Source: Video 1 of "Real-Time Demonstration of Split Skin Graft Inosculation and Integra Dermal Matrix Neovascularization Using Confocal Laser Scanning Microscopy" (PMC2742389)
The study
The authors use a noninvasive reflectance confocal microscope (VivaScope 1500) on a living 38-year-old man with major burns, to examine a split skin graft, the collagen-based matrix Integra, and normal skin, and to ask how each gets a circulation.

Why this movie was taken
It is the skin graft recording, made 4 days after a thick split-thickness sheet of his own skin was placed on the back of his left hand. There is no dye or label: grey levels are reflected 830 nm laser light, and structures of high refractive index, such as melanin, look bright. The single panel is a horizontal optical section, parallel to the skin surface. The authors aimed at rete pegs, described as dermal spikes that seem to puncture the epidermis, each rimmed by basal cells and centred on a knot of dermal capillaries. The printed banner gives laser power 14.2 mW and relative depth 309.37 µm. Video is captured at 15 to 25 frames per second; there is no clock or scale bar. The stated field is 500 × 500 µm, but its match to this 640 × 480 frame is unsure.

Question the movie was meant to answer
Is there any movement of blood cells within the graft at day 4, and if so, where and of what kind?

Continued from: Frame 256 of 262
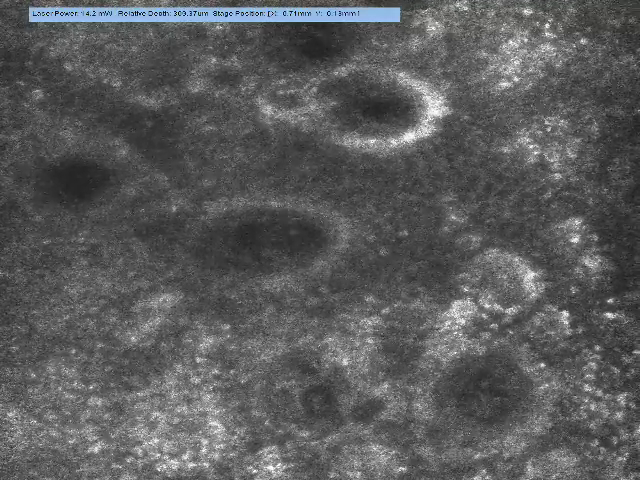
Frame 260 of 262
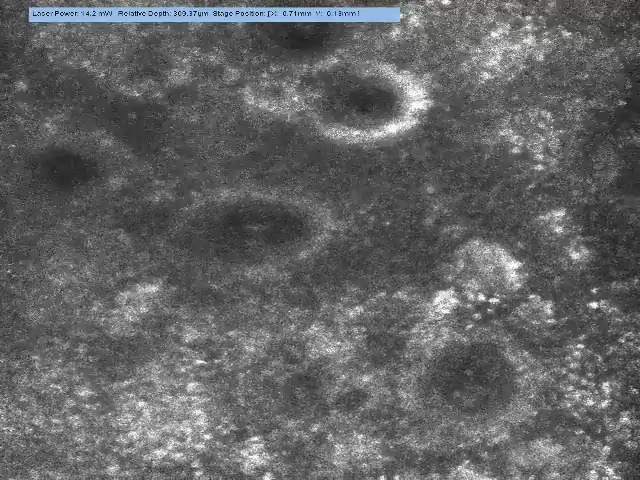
Blood cells are probably crossing the central papilla's capillary loop again, though movement of the skin clouds part of the evidence. At the first step the section jumps nearer the papillary tips: the leftmost core narrows, the small tip's dark ring blurs, and the rounded clump beside the lower right papilla fills in. The ring I described last time was therefore at least partly an effect of depth. At that same step, a pair of grains appears in the central core and a compact grain in the lower right core, so either could have been brought into view rather than carried in.

The next images are nearly identical, probably repeats, so their persistence does not show stalled cells. In the final step the central pair becomes a short elongated reflection and the lower right grain is lost, while nearby clumps keep their form. That fits moving cells better, although the tissue shifts unevenly. The strongly rimmed and uppermost cores show no distinct cell. Direction and net through-flow remain unproven.

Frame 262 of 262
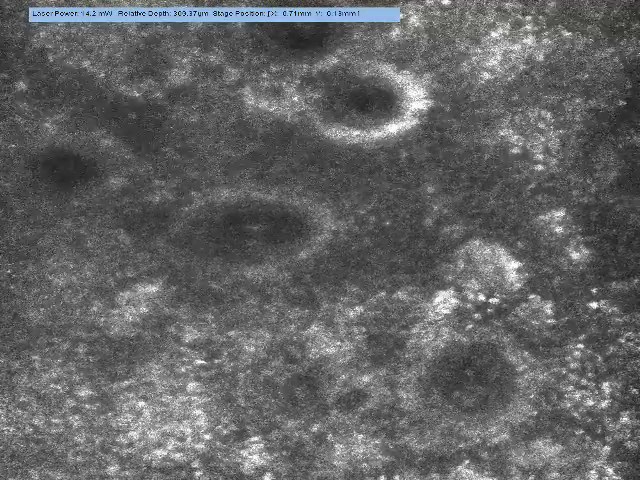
The blood cells in the graft show no movement over these last two steps, because the same captured image is being held. The short reflection in the central papilla's loop and the weak grain in the lower right core therefore say nothing about stalled cells. The strongly rimmed and uppermost cores still show no distinct cell, and small losses of faint detail are no larger than this frame's smoothing.

Taken together, the recording supports mobile blood cells within the dermal papillae at day 4: most convincingly in the uppermost loop, then in the central and lower right loops, with a few single-image passages in the strongly rimmed one. Bodies return to the same few places in each core but seldom hold their place between captured images. That fits cells carried in plasma through persistent vessels faster than they are sampled. Whether delivery is stop-and-go or a steady stream with gaps between cells cannot be told at this sampling. The connection to the wound bed is not visible, and no cell was followed along a vessel, so oscillation and net through-flow cannot be separated.

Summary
A skin graft has no blood supply when placed. It survives on fluid from the wound bed until vessels connect, and capillary loops in its dermal papillae then feed the avascular epidermis. At day 4 this graft still has its papillae, seen as weakly reflecting cores, one with a strong, uneven rim of basal cells.

The 262 frames hold only 84 distinct images, each shown for three or four frames. At the stated capture rate these span about 3.4 to 5.6 seconds; at 30 frames per second the file would play for 8.7 seconds, so the true time scale is uncertain. In the uppermost papilla, small reflective bodies come and go from the first second, for example at frames 16, 54, 132 and 216. The central papilla shows weaker changes (88, 157, 210), and the lower right papilla distinct passing bodies (145, 151, 216, 248). The strongly rimmed papilla shows a few single-image passages (41, 107, 151, 204, 220). The graft drifts with the hand, and the section sinks slowly before jumping back toward the papillary tips at frame 257.

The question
The movie answers partly. Blood cells are probably moving inside the graft at day 4, within dermal papillae. The best evidence is the uppermost core, whose pattern changes in almost every captured image while the surrounding clumps keep theirs. The lower right and central cores are next, and the strongly rimmed core is supported by a bright body present in one image (220) and absent from the next (223), and by a reflection that recurs at one spot.

Bodies revisit the same places but rarely stay there from one image to the next, so cells cross the plane faster than they are sampled. This looks intermittent, but gaps between cells in steady single-file flow would look the same, and a papilla in the authors' normal-skin recording also shows brief, isolated grains. Apparent pauses in this movie are repeated images. No cell was followed along a vessel, so direction, speed, and through-flow versus oscillation remain unanswered. Cell type is also unresolved.

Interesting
1. The leftmost papilla shows no cell in any of the 84 images. Its loop may not yet be refilled, or may lie outside this plane. Confidence is high for the absence, low for the cause. Depth stacks with video at each level, repeated daily, would separate these.

2. The uppermost and central loops brighten independently, with essentially no correlation between them, and strong bodies in the uppermost core become rarer: 17 of the first 33 images, but 9 of the next 39. Separate feeders or chance spacing of cells could give the first; falling delivery or the slowly deepening section could give the second. Confidence is moderate for the counts, low for the causes. Longer, faster recordings at a held depth, with a pulse trace, would test this.

3. Lumpy reflective aggregates, with small bright grains between them, persist beside the lower right papilla. They could be pigmented keratinocytes, melanin-laden macrophages or inflammatory cells responding to grafting. Confidence is high that they are fixed over these seconds, low on identity. Hourly imaging for crawling, then a small biopsy stained for melanocyte, macrophage and leukocyte markers, would decide.

